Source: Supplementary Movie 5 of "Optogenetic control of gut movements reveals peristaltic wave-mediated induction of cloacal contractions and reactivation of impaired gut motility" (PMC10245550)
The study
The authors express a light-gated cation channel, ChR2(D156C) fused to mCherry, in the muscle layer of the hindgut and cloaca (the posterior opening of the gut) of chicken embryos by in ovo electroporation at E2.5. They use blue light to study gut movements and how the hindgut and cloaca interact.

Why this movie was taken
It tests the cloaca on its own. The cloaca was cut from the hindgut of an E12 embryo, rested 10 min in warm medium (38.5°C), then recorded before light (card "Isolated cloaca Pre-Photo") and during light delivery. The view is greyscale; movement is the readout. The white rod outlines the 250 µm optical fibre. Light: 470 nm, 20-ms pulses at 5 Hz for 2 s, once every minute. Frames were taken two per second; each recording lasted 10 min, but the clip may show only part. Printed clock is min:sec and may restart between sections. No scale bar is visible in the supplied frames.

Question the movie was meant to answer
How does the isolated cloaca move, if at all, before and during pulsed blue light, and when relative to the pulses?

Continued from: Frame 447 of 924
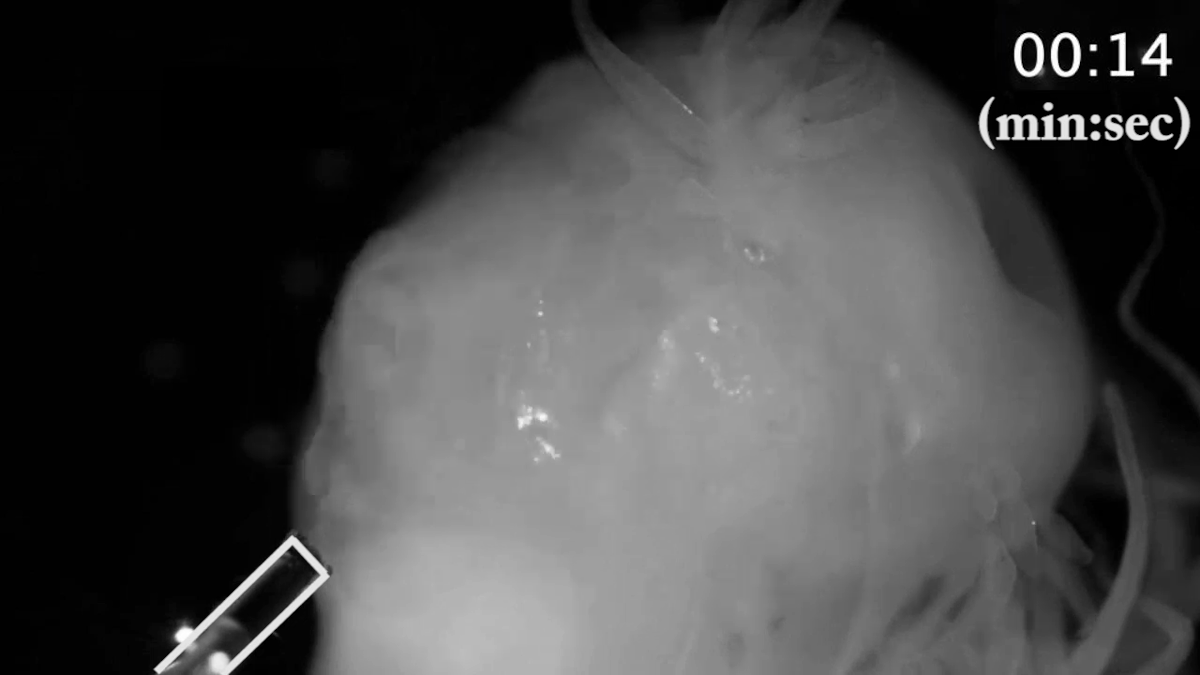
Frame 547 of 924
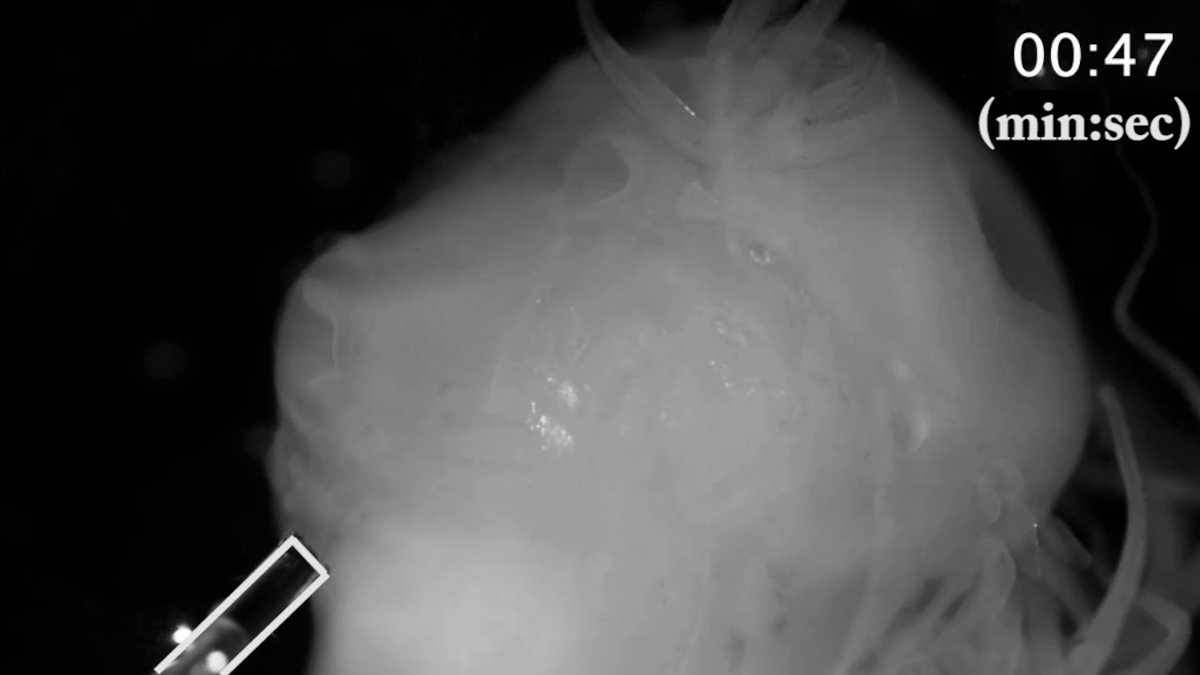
The cloaca reaches its peak shortening at about 00:16, roughly four seconds after the light has gone, and then relaxes, so the response was one transient contraction rather than sustained tone. At the peak the folded end has drawn back by about 340 µm at mid-lip and 410 µm at its upper part, against only some 60-130 µm beside the fibre. Re-extension is fastest from about 00:17 to 00:23, then slows, and by 00:47 the lip has regained nearly nine-tenths of the loss. The mid-chamber furrow smooths out, the lip's creases reappear and the bulge toward the feather buds subsides, consistent with displaced contents returning.

Underneath, calcium is probably being pumped out or stored and myosin dephosphorylated, while elastic wall and contents push the end back. Because D156C channels stay open far longer than wild-type ones (PMC8909857), channel closure alone probably does not set this duration; inactivating calcium entry or potassium currents may end it.

One weak tightening interrupts the recovery at about 00:40-00:44 with no light bar present: the lip's outer face draws in by about 15 µm while the crease behind it moves outward. It resembles the rim's weak activity before light, so that intrinsic excitability has persisted.

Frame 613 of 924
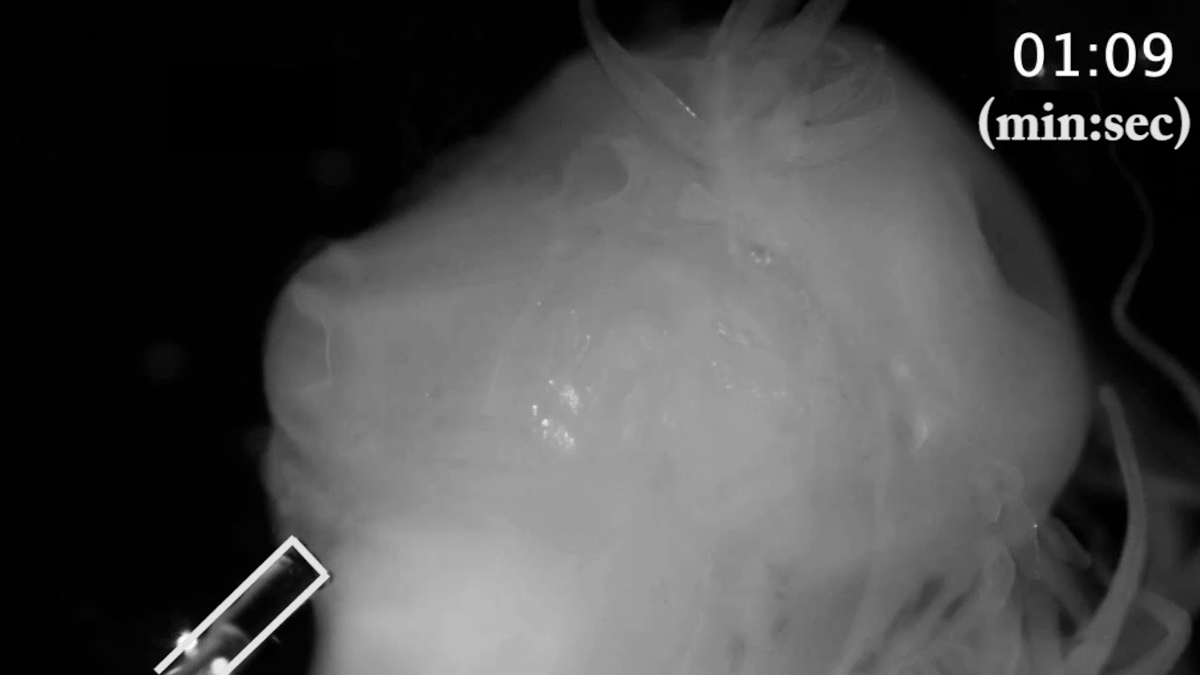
The cloaca completes a slow recovery here and starts no second strong contraction. The folded end creeps outward by about 50 µm more between 00:47 and 01:09, fastest at first and then slowing, while the far wall and feather buds hold still. Its extension now matches or slightly exceeds where it stood before the first train, so the shortening was fully reversible.

This decelerating tail probably reflects falling residual muscle tone plus viscoelastic recoil of the wall and its contents. The slow outward creep before the first train looked similar, so it too may have been relaxation or settling.

No further rim tightening appears during this creep, although more than 23 s have passed since the weak one near 00:42, so the intrinsic rhythm is irregular or partly suppressed after a strong contraction. No large contraction has come in nearly a minute without a light bar, which modestly favours light as the trigger of the strong event, while the small rim movements need no light. The next train, due at about 01:10, will find a largely relaxed chamber.

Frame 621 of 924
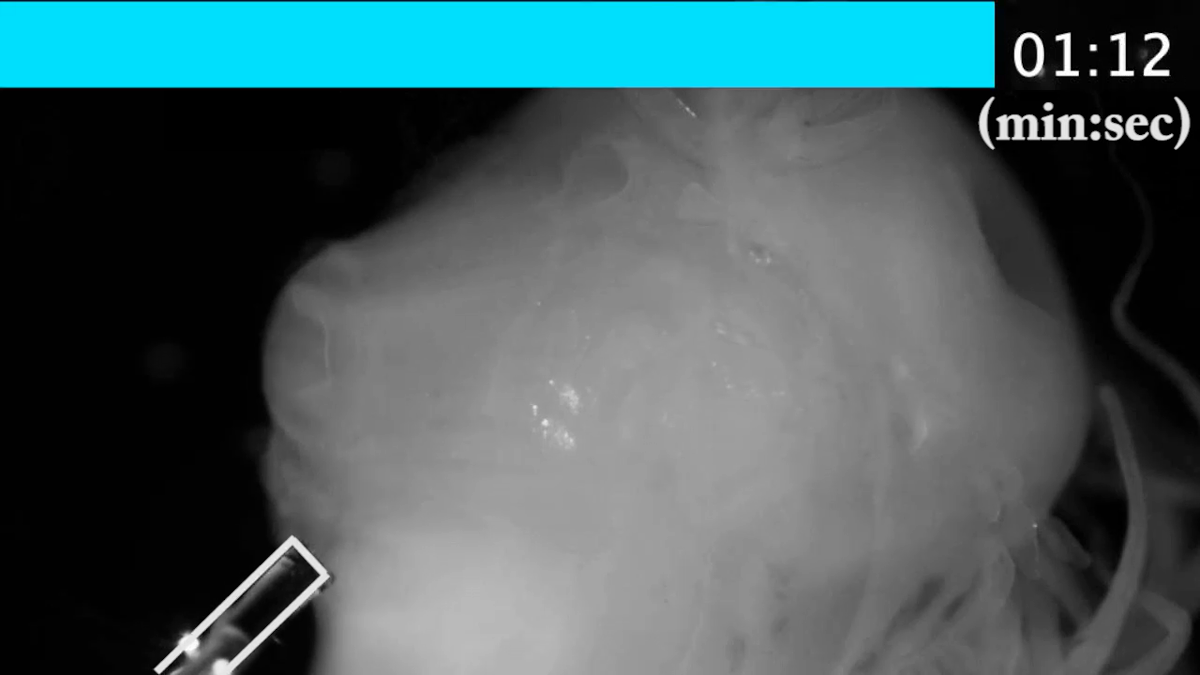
The cloaca has received its second light train, about a minute after the first, but has not yet contracted visibly at the folded end. From 01:10 to 01:12 the lip's outer face and the crease behind it stay within about 10 µm of where they were, without the slight narrowing of roughly 10 µm seen at this stage of the first train. The slow outward recovery has also almost stopped, so the muscle starts from a steady, extended state. The absence of that narrowing now makes it somewhat more likely that it was one of the rim's own weak tightenings rather than a regular part of the light response.

The fine relief of the mid-chamber surface becomes slightly different late in the train, with faint curved shading where the furrow formed before. This could be early shortening there, but it is too weak to call.

This is not yet a failed response, because the first contraction grew mostly after light-off. Muscle cells may still be building depolarisation and calcium; lingering inactivation of calcium channels after the first contraction could also delay or weaken recruitment.

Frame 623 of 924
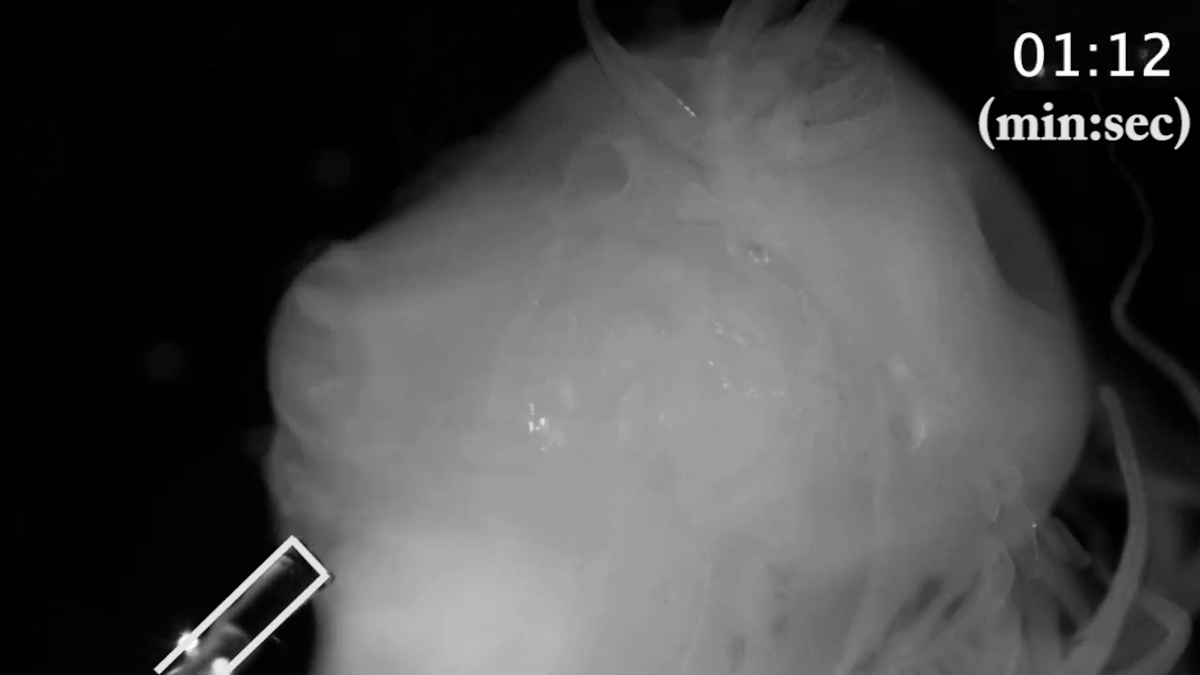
The cloaca begins a second contraction as the second light train ends, so the delay in the last note was a lag and not a failed response. Within the same clock second (01:12), the lip's outer face draws in by roughly 20-30 µm and the sharp crease behind it fades, while the fibre, adjacent flank and far wall hold still. The mid-chamber glints shrink and rearrange, so the wall is probably changing tilt there too, as it did at this stage of the first contraction.

Repetition at the same phase of two trains a minute apart, after a steady extended state, makes coincidence with spontaneous movement much less likely, though a one-minute intrinsic rhythm is not strictly excluded. The inward pull is smaller than at the first light-off, when the lip had already moved about 55 µm. At this speed the gap amounts to less than half a second, about one recorded frame, so it does not yet show slower or weaker recruitment. Whether the contraction grows in the dark is still to be seen.

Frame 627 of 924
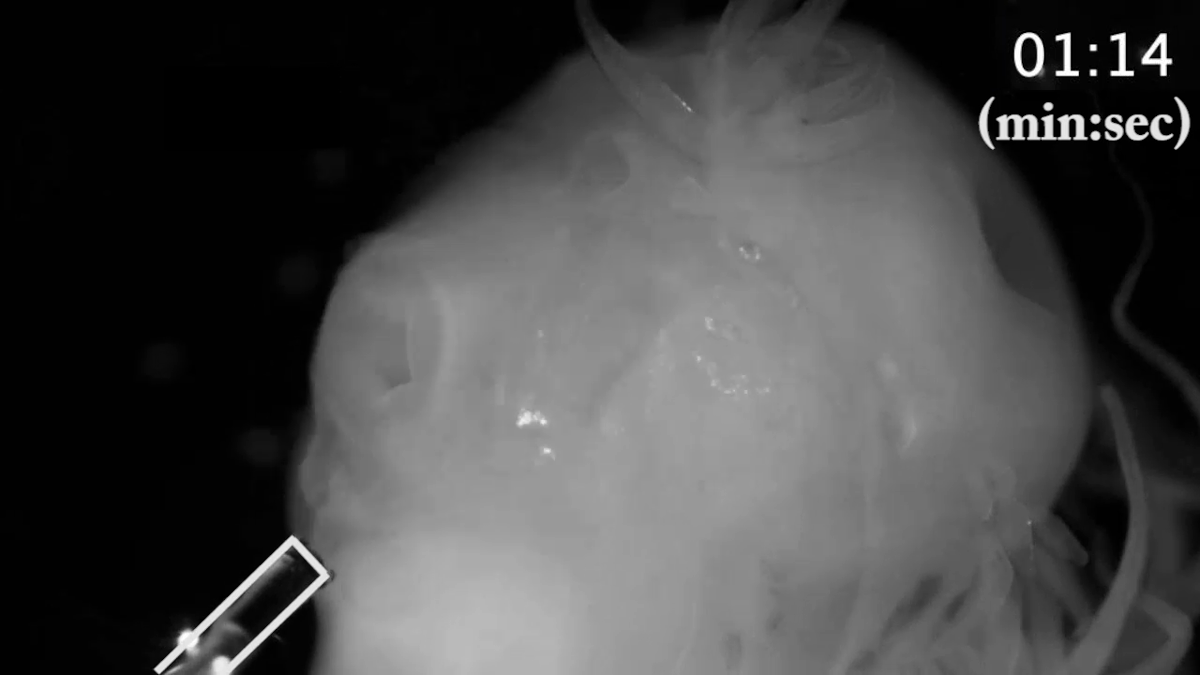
The cloaca's second contraction grows strongly in the dark, as the first did. The middle of the lip draws in by roughly 80 µm in the first half second or so after the last view, then by about 130 µm more by 01:14, but the part beside the fibre moves only about half as far. Surface marks in mid-chamber and near the feather buds shift some 40 µm the opposite way, toward the lip, while the far wall stays put. The wall is therefore shortening lengthwise, and the mid-chamber furrow returns, probably with some circular tightening.

A sharp-edged recess and a ridge behind it appear in the folded end. Lengthwise pull may be tilting or opening the cut mouth, or a fold may be buckling inward.

Two similar contractions, each following a train, make light the likely trigger. Retraction is about 235 µm here against roughly 275 µm at this stage of the first contraction. With the lip moving this fast, a difference of a fraction of a second would account for that, so the two responses are alike within the timing the recording allows; the contraction may not have peaked.

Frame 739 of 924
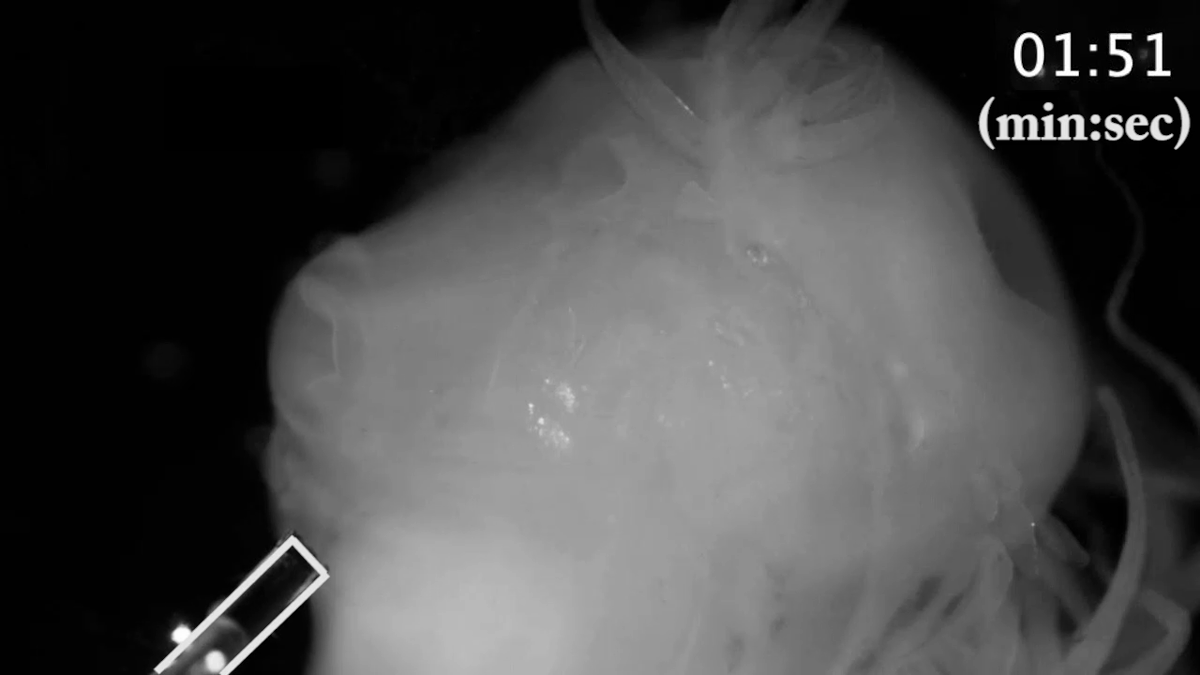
The cloaca first completes and then relaxes from its second contraction, which is again a single transient and not lasting tone. Shortening continues past 01:14: mid-lip peaks at about 310 µm near 01:15 and the upper lip at about 380 µm near 01:17, and the recess closes as the end tucks back. By 01:20 the upper corner has begun to re-form and part of the retraction is already undone. Re-extension is fast until about 01:24, hesitates briefly, then becomes ever slower, and by 01:51 about nine-tenths of the length is regained. The recess reopens as a narrow slit and shrinks to a crease, the mid-chamber furrow smooths, and the bulge toward the feather buds subsides, so lengthwise and probably circular tension are falling together.

This fast-then-slow course resembles the first recovery, suggesting that calcium removal, myosin dephosphorylation and viscoelastic recoil set the duration in both. The recess reverses fully, favouring a fold bent by wall tension over lasting displacement of the cut edge. The brief hesitation could be another weak tightening of the rim, but it is too slight to be sure. No further strong contraction or light bar appears, which again fits light as the trigger.

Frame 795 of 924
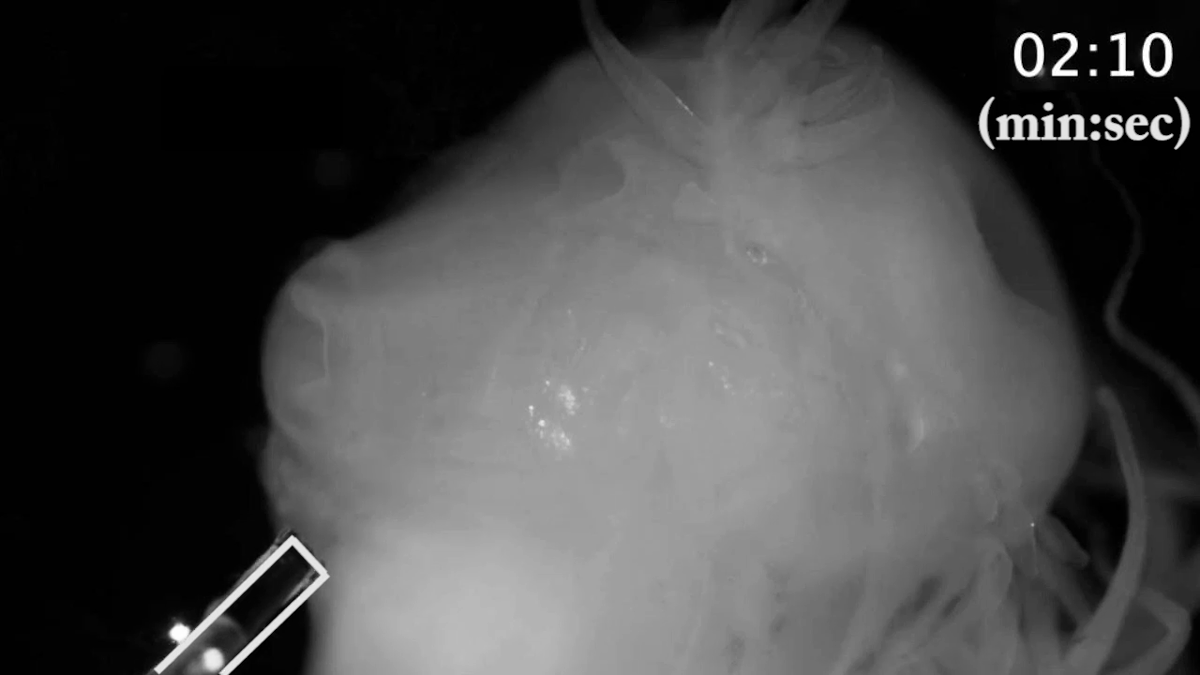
The cloaca finishes relaxing from its second contraction and starts no third large one, but its rim makes another weak tightening without light. Between about 01:54 and 01:59 the lip's outer face draws in by nearly 20 µm and eases back, while the crease behind it moves some 50-60 µm outward and afterwards settles back by about 20 µm. The lip is therefore narrowed from both sides, probably by circular muscle. The movement builds and fades over several seconds and stays at the folded end, like the weak tightenings before light and during the first recovery. The rest of the interval is slow creep, about 30 µm outward in all by 02:10, with the far wall and feather buds still.

Extension now equals or slightly exceeds that before the second train, so this contraction too was fully reversed.

The rim thus keeps a weak activity of its own between trains, probably from local pacemaker-like cells or muscle, and it does not recruit the chamber. Only the strong, chamber-wide contractions have so far needed a train. The third train is due now, though no bar is visible yet.

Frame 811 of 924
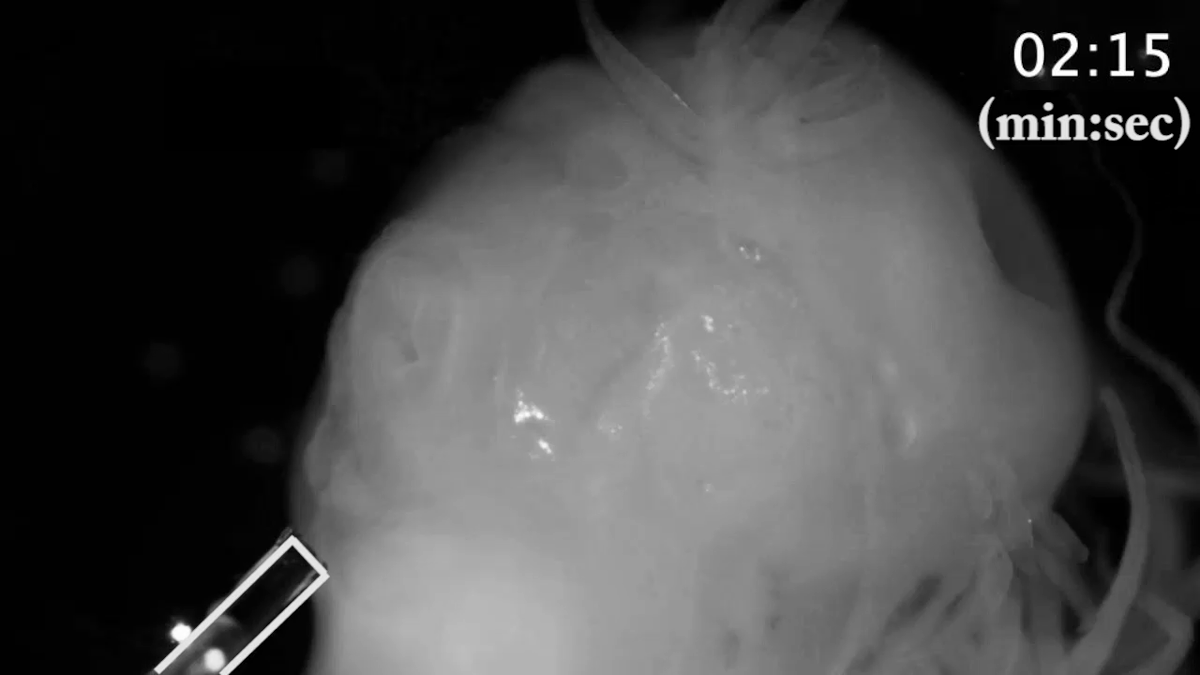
The cloaca contracts a third time, again about one minute after the previous train, and most of the shortening happens in the dark. The lip stays still while the bar is present from 02:10 to 02:12, then mid-lip draws in by roughly 120 µm by 02:13, 250 µm by late in 02:14 and 320 µm by 02:15, while the part beside the fibre moves only about half as far or less. The recess opens, then starts to close as the end tucks back. The mid-chamber furrow deepens and the wall toward the feather buds bulges, so lengthwise and probably circular muscle shorten together around displaced contents.

Three strong contractions locked to three trains make light the very probable trigger, since the rim's own weak tightenings keep other times and never involve the chamber. The lag suggests that depolarisation must recruit coupled cells and calcium entry before force appears; in light-driven mouse stomach muscle, blocking gap junctions weakened and slowed the contraction (PMC8039938). At this stage all three contractions have drawn mid-lip in by about 310-330 µm, so the response is highly repeatable and shows no clear fatigue at one-minute intervals.

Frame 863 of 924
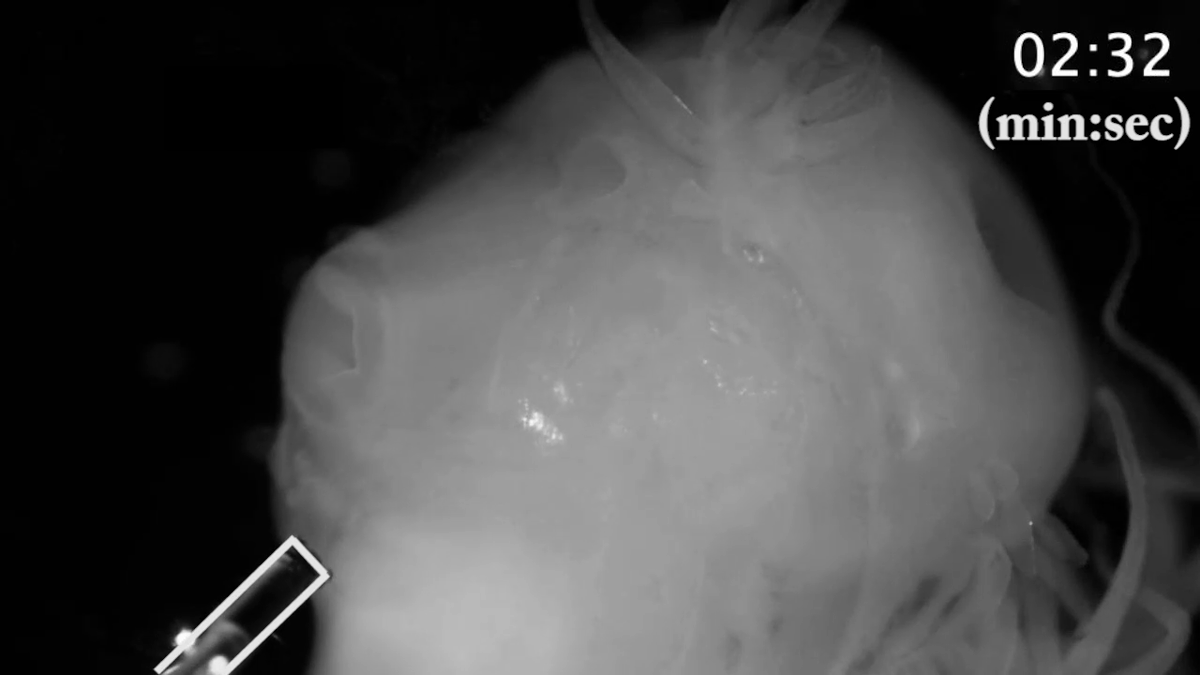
The cloaca now relaxes from its third contraction, so strong shortening again gives way to recovery within seconds of the train. Near-maximal retraction lasts to about 02:18, when only the upper corner has begun to re-form. The lip re-extends fastest between 02:18 and 02:21, then progressively slower, regaining roughly 240-300 µm of the 330 µm by 02:32, while the part beside the fibre moves only about half as far. The mid-chamber furrow has smoothed by about 02:21-02:24 and the bulge toward the feather buds subsides, so circular tension there probably falls early as contents return toward the lip.

The recess reappears sharply by 02:21, retracing in reverse its closure near the peak, which further supports a fold bent by wall tension. The delayed, then decelerating course repeats the earlier recoveries, fitting falling calcium and myosin activity followed by viscoelastic recoil. A complete return is not yet visible, but no contraction interrupts this one.

